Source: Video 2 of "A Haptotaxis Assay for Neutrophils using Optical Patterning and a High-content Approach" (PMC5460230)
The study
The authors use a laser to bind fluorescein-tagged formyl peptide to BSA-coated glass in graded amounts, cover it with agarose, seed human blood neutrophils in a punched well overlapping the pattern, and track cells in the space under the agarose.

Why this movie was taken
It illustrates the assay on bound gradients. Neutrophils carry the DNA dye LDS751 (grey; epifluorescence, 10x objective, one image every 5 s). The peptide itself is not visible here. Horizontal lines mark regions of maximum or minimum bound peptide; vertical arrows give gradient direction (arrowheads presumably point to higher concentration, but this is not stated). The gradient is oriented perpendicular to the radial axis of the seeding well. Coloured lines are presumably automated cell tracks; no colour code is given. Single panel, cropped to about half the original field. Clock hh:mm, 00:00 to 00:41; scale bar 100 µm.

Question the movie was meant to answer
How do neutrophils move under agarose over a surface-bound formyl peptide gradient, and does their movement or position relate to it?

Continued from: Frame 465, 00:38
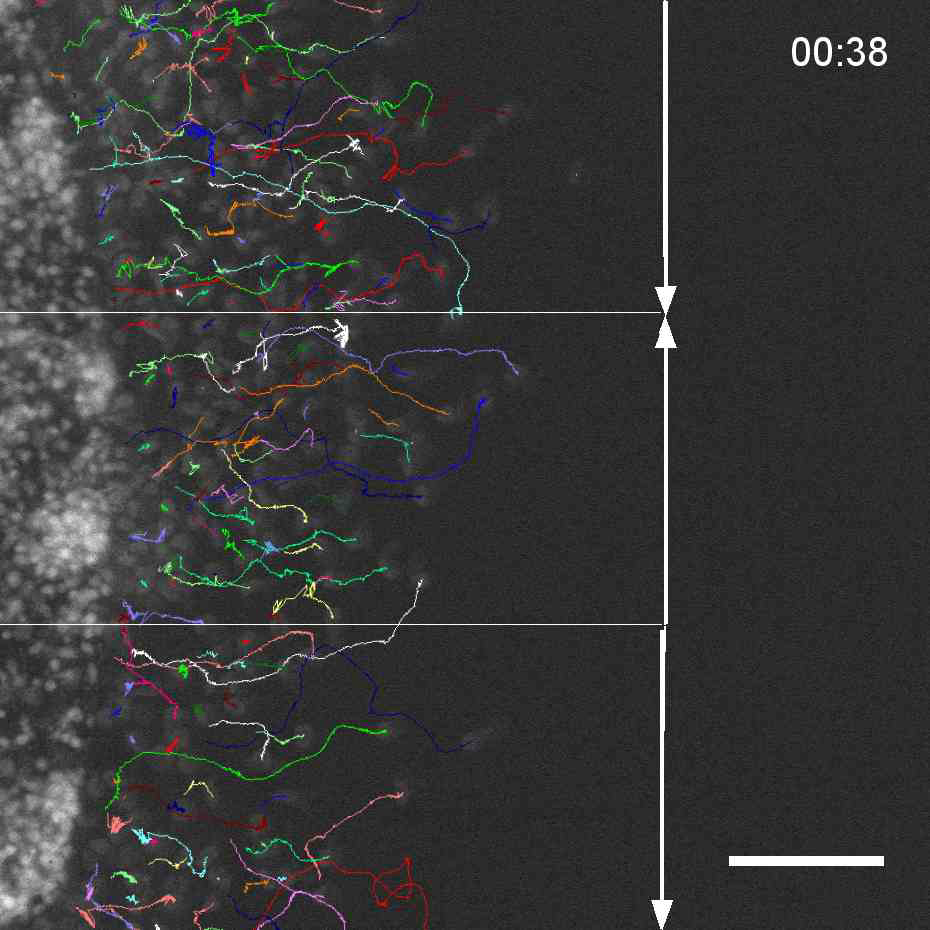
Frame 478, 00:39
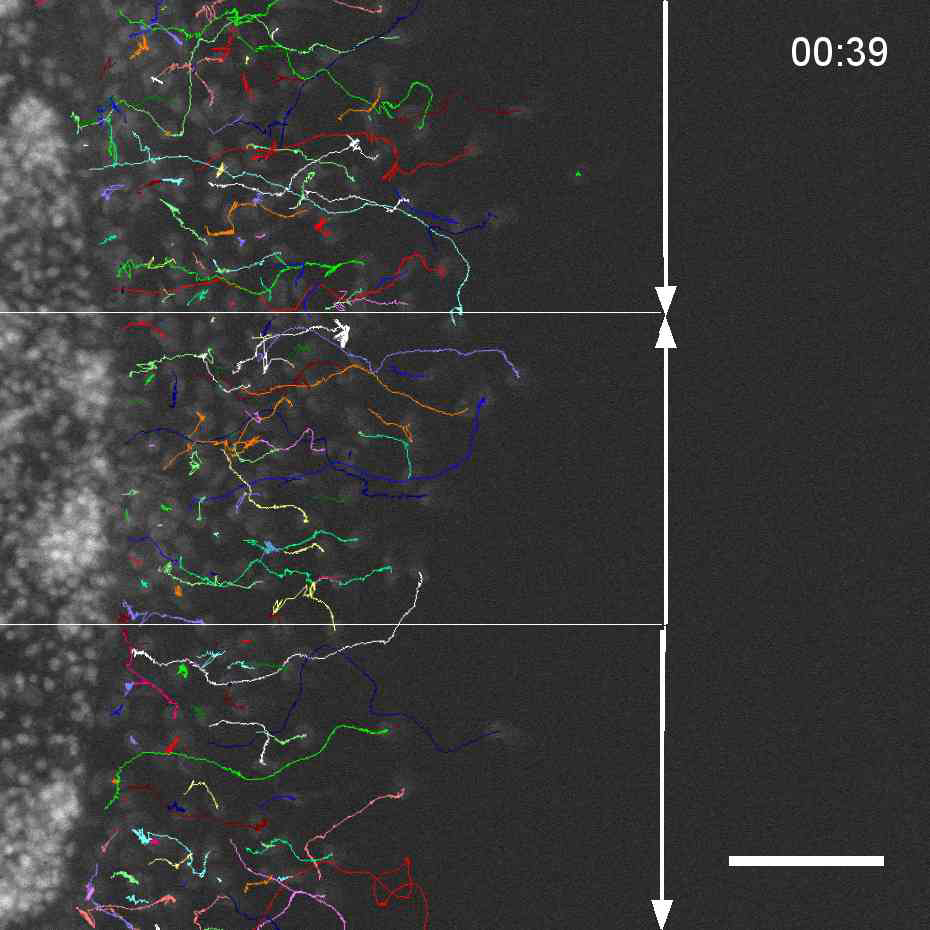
The leading neutrophils keep switching between crawling and pausing, and their turns still do not follow the pattern. In about a minute, the cell that had run 50 µm down from the presumed maximum levels out and gains roughly 13 µm outward, while two neighbours between the lines move about 10 µm toward the minimum. Below the minimum, the leader that had slanted along its arrow now bends against it, advancing about 16 µm. Such reversals fit repeated repositioning of the front, though a weak cue could still be hidden.

The earlier lead cell, the one nearest the maximum and the cell that crossed the minimum gain only 0-4 µm each, so pausing occurs at several peptide levels. The curled leader's track now slips about 6 µm past the maximum, a small step that further weakens retention there. Tracking resumes on the farthest nucleus where it had paused, so that cell has probably stayed put.

The well clusters hold their places.

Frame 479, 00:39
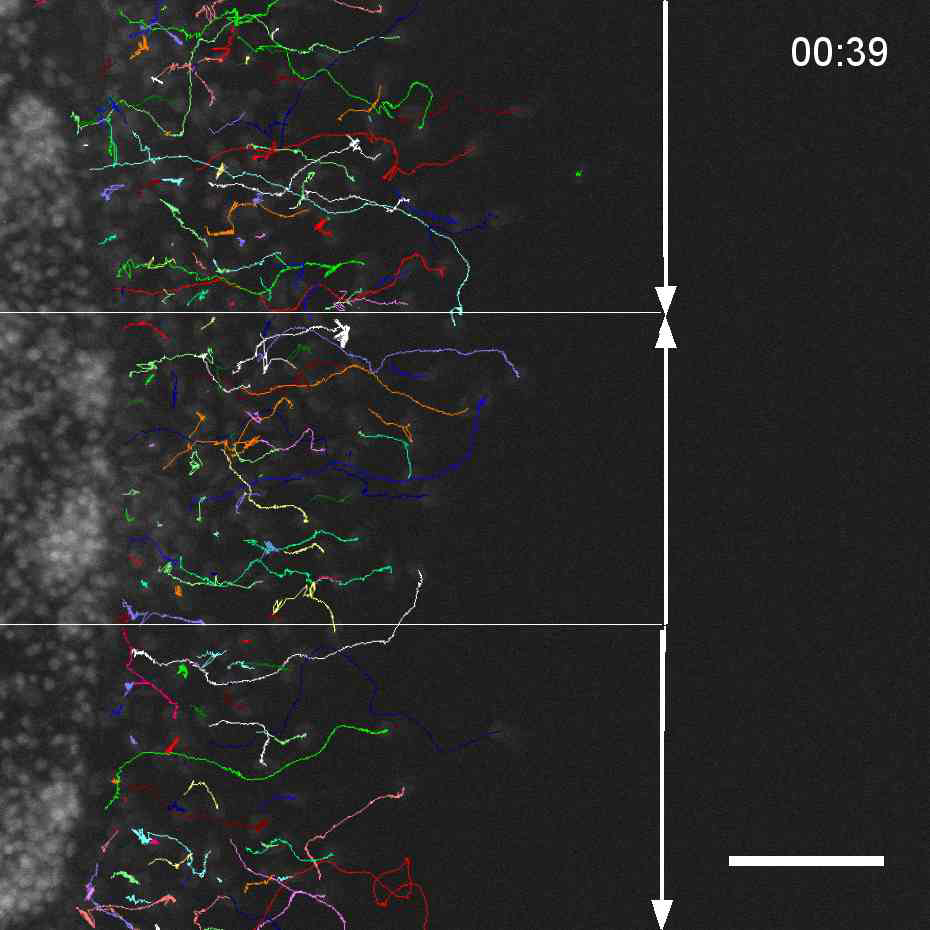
The neutrophils barely moved in what is probably only a few seconds. Leading cells on both sides of the presumed minimum hold their positions to within about 1-3 µm. The most visible small step is by the cell below the minimum that had begun bending against its arrow, which adds about 3 µm on that heading, so its polarity probably persists. The curled leader stays within a few micrometres of the maximum, too little to tell retention from an ordinary pause. The earlier lead cell between the lines also remains stalled.

Near the well, one short track just below the maximum lengthens by several micrometres away from the line, but among such crowded, faint nuclei this could be a tracking jump. Nothing here strengthens the case for haptotaxis.

Inside the well, the clusters keep their places. Their nuclei dim together with the rest of the field, by about a quarter and without losing sharpness, so this is an illumination flicker and not cells dispersing or losing dye.

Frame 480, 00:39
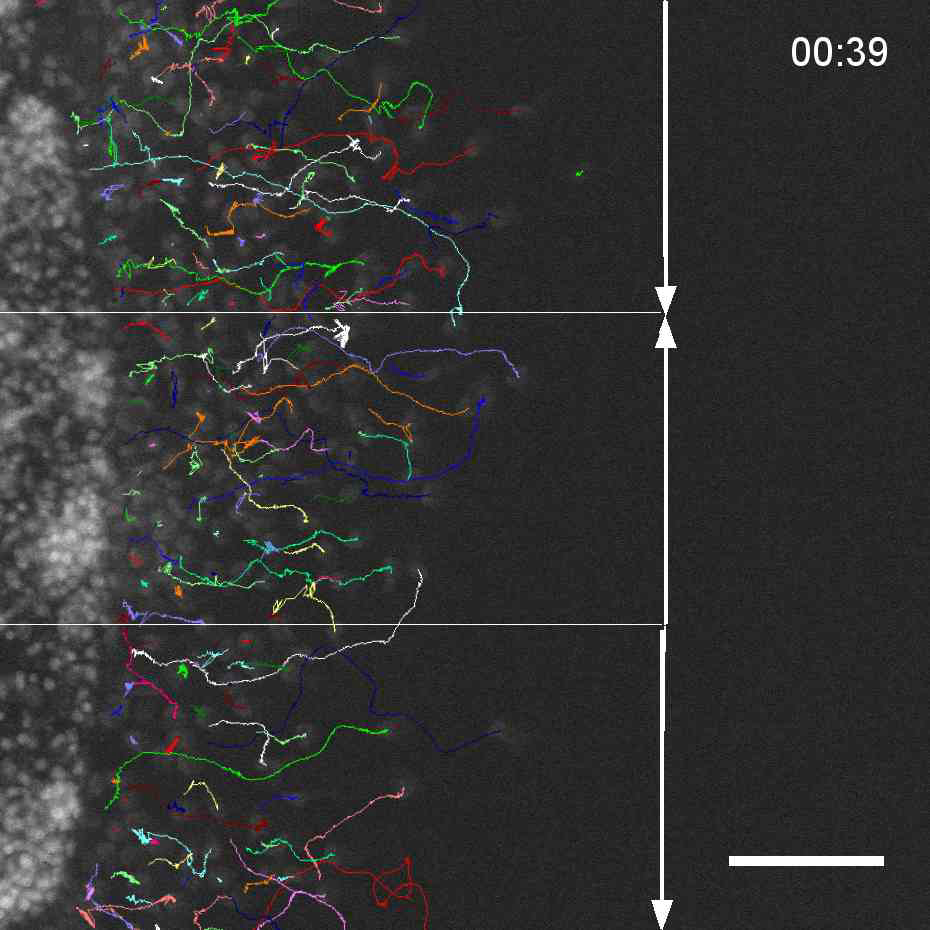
The neutrophils again hold almost still over what is probably only a few seconds, so the interval adds no evidence for or against haptotaxis. On both sides of the presumed maximum and minimum, the leading cells stay within about 1-3 µm of where they were. The curled leader remains just past the maximum, and the earlier lead cell between the lines is still stalled, as is the cell that crossed the minimum. Pausing at these different peptide levels is more consistent with cells intermittently losing polarity or gripping more firmly than with capture at a peptide peak, but the nuclear dye cannot separate these.

In the well, the clusters keep their positions and approximate sizes while the nuclear signal returns to nearly its earlier level in all bands at once. Recovery this fast and uniform confirms that the dimming in the last note was in the illumination, not in the cells; real cluster growth and fusion took minutes.

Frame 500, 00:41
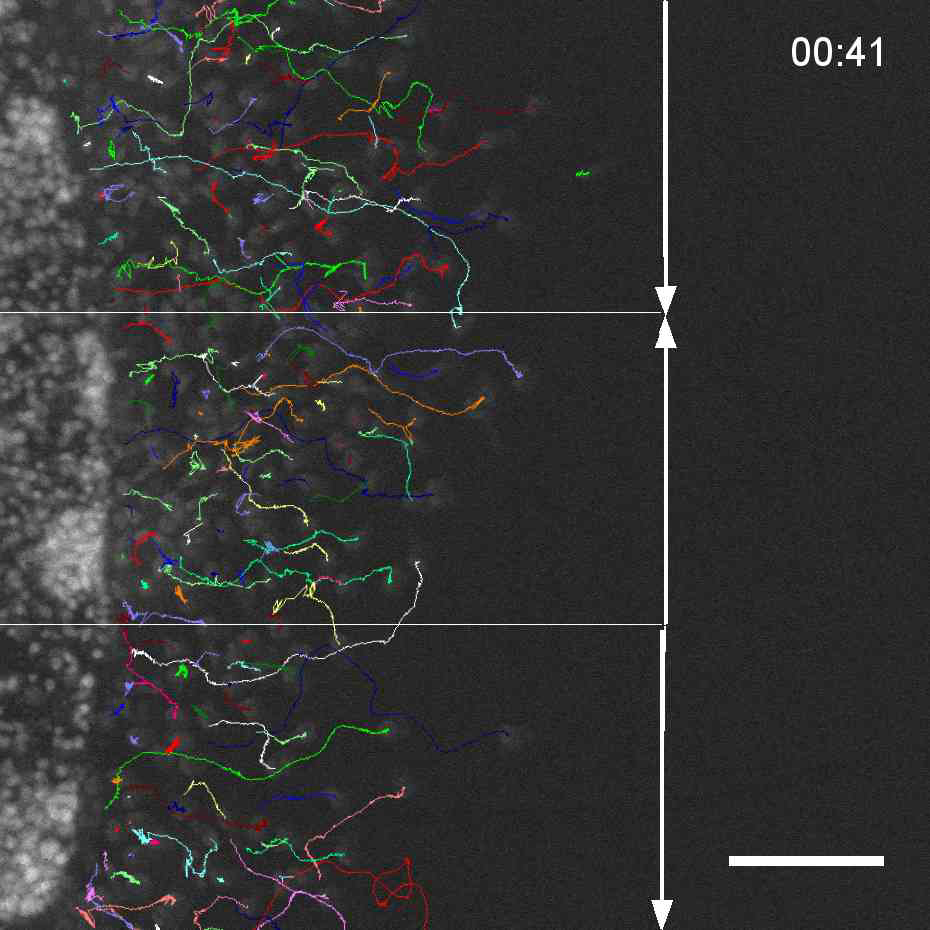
At the end of the movie, the neutrophils are still alternating between crawling and pausing, with no shared direction relative to the bound peptide. In roughly a minute and a half, two outer cells above the presumed maximum gain about 11 µm, mostly outward, while two others move 10-16 µm toward the line. Between the lines, one cell descends about 12 µm; another bends up-gradient onto the stalled lead cell's position as that track vanishes, so contact or a tracking swap is possible. A third, already past the minimum, continues about 8 µm beyond it, again consistent with persistent polarity. The curled leader stays beside the maximum, but as a single case.

In the well, the aggregate that once sat on the maximum remains as a thin band of nuclei against the margin, now centred about 40 µm away from the line, and the cluster between the lines slides a little farther toward the minimum. Over the whole movie, tracked cells average about 3 µm/min outward but only about 0.2 µm/min sideways, and that slightly down the presumed gradient. Outward invasion is therefore clear while up-gradient steering is not, although cells are somewhat denser around the maximum than around the minimum. A control without a gradient is needed to interpret that difference.

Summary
Human neutrophils began packed in the seeding well, with almost none under the agarose (00:00). Within minutes they entered singly and crawled at about 8 µm/min on average, with bursts above 20 µm/min. By 00:08 the leaders were roughly 100 µm from the well margin, by 00:20 about 220 µm, and by 00:41 about 310 µm, with about 200 cells filling the space behind.

In other work, such travel depends on a self-sustaining actin front, a contractile rear and receptor signals that bias where the front forms. The nuclear dye shows only the resulting paths: steady runs, pauses and sharp turns. Crowding, spontaneous motility, attractants from the well or contact with the peptide could each contribute to the outward spread. In the study's vehicle control, with a less crowded well, far fewer cells leave and they meander near the margin, so motility alone is probably not enough.

In the well, nuclei gathered into compact clusters by 00:08. Several later merged, including two below the minimum by 00:13, two above the presumed maximum by 00:20 and two between the lines by 00:29, while a small one dispersed. Adhesion and relayed attractants such as LTB4 are likely but unseen causes.

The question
The movie answers this partly. It clearly shows neutrophils invading as individuals, with persistent but intermittent crawling (00:08, 00:20, 00:33). It does not show steering up the gradient: averaged over tracked nuclei, cells move about 3 µm/min outward but about 0.2 µm/min sideways, slightly down the presumed gradient. Neighbours turn opposite ways, cells leave the presumed maximum (00:20), and one crosses the minimum on an unchanged heading (about 00:34).

Position is less neutral. Within 50 µm of the maximum there are about 16 cells, against 8 near the minimum, at 00:10, and about 38 against 26 at 00:41. The difference is present from early on and the region above the maximum is just as full, so it probably reflects where cells entered rather than later sideways accumulation. Peptide could promote entry: in the study's uniform-peptide movie, roughly one and a half times as many cells penetrate over saturated peptide as over one fifth of it. Uneven loading or agarose sealing remains possible here. Fragmented tracks and unstated arrow direction also limit the reading; replicate fields and a uniform-peptide control at the same loading would settle it.

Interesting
First, clusters form, fuse and drift in the well without following the peptide. The one centred on the maximum at 00:08-00:15 slides about 40 µm off it by 00:41, and the fused one between the lines drifts toward the minimum. This could be swarm-like aggregation, which in other work depends on LTB4 released by the neutrophils themselves (PMC10777075). I am fairly sure of clustering, fusion and drift; the cause is a guess. Blocking β2 integrins or LTB4 receptors, with confocal imaging, would test it.

Second, invasion slows. The front gains about 120 µm from 00:08 to 00:20 but only about 75 µm by 00:33 and little afterward. Median speed falls from about 8 to below 3 µm/min, and cells moving less than 3 µm/min rise from about a fifth to more than half, both near the well and farther out. Random turning alone cannot lower speed, so stronger adhesion, receptor desensitisation, crowding or a fading outward cue are better candidates. I am fairly sure of the slowing, not of its cause. Varying seeding density and peptide dose would help.

Third, some cells pause, then resume or turn sharply, at different peptide levels. This may reflect intermittent loss and rebuilding of polarity. Pausing is clear for individual cells; the cause is a guess. Imaging F-actin and myosin alongside nuclei, with and without peptide, would test it.

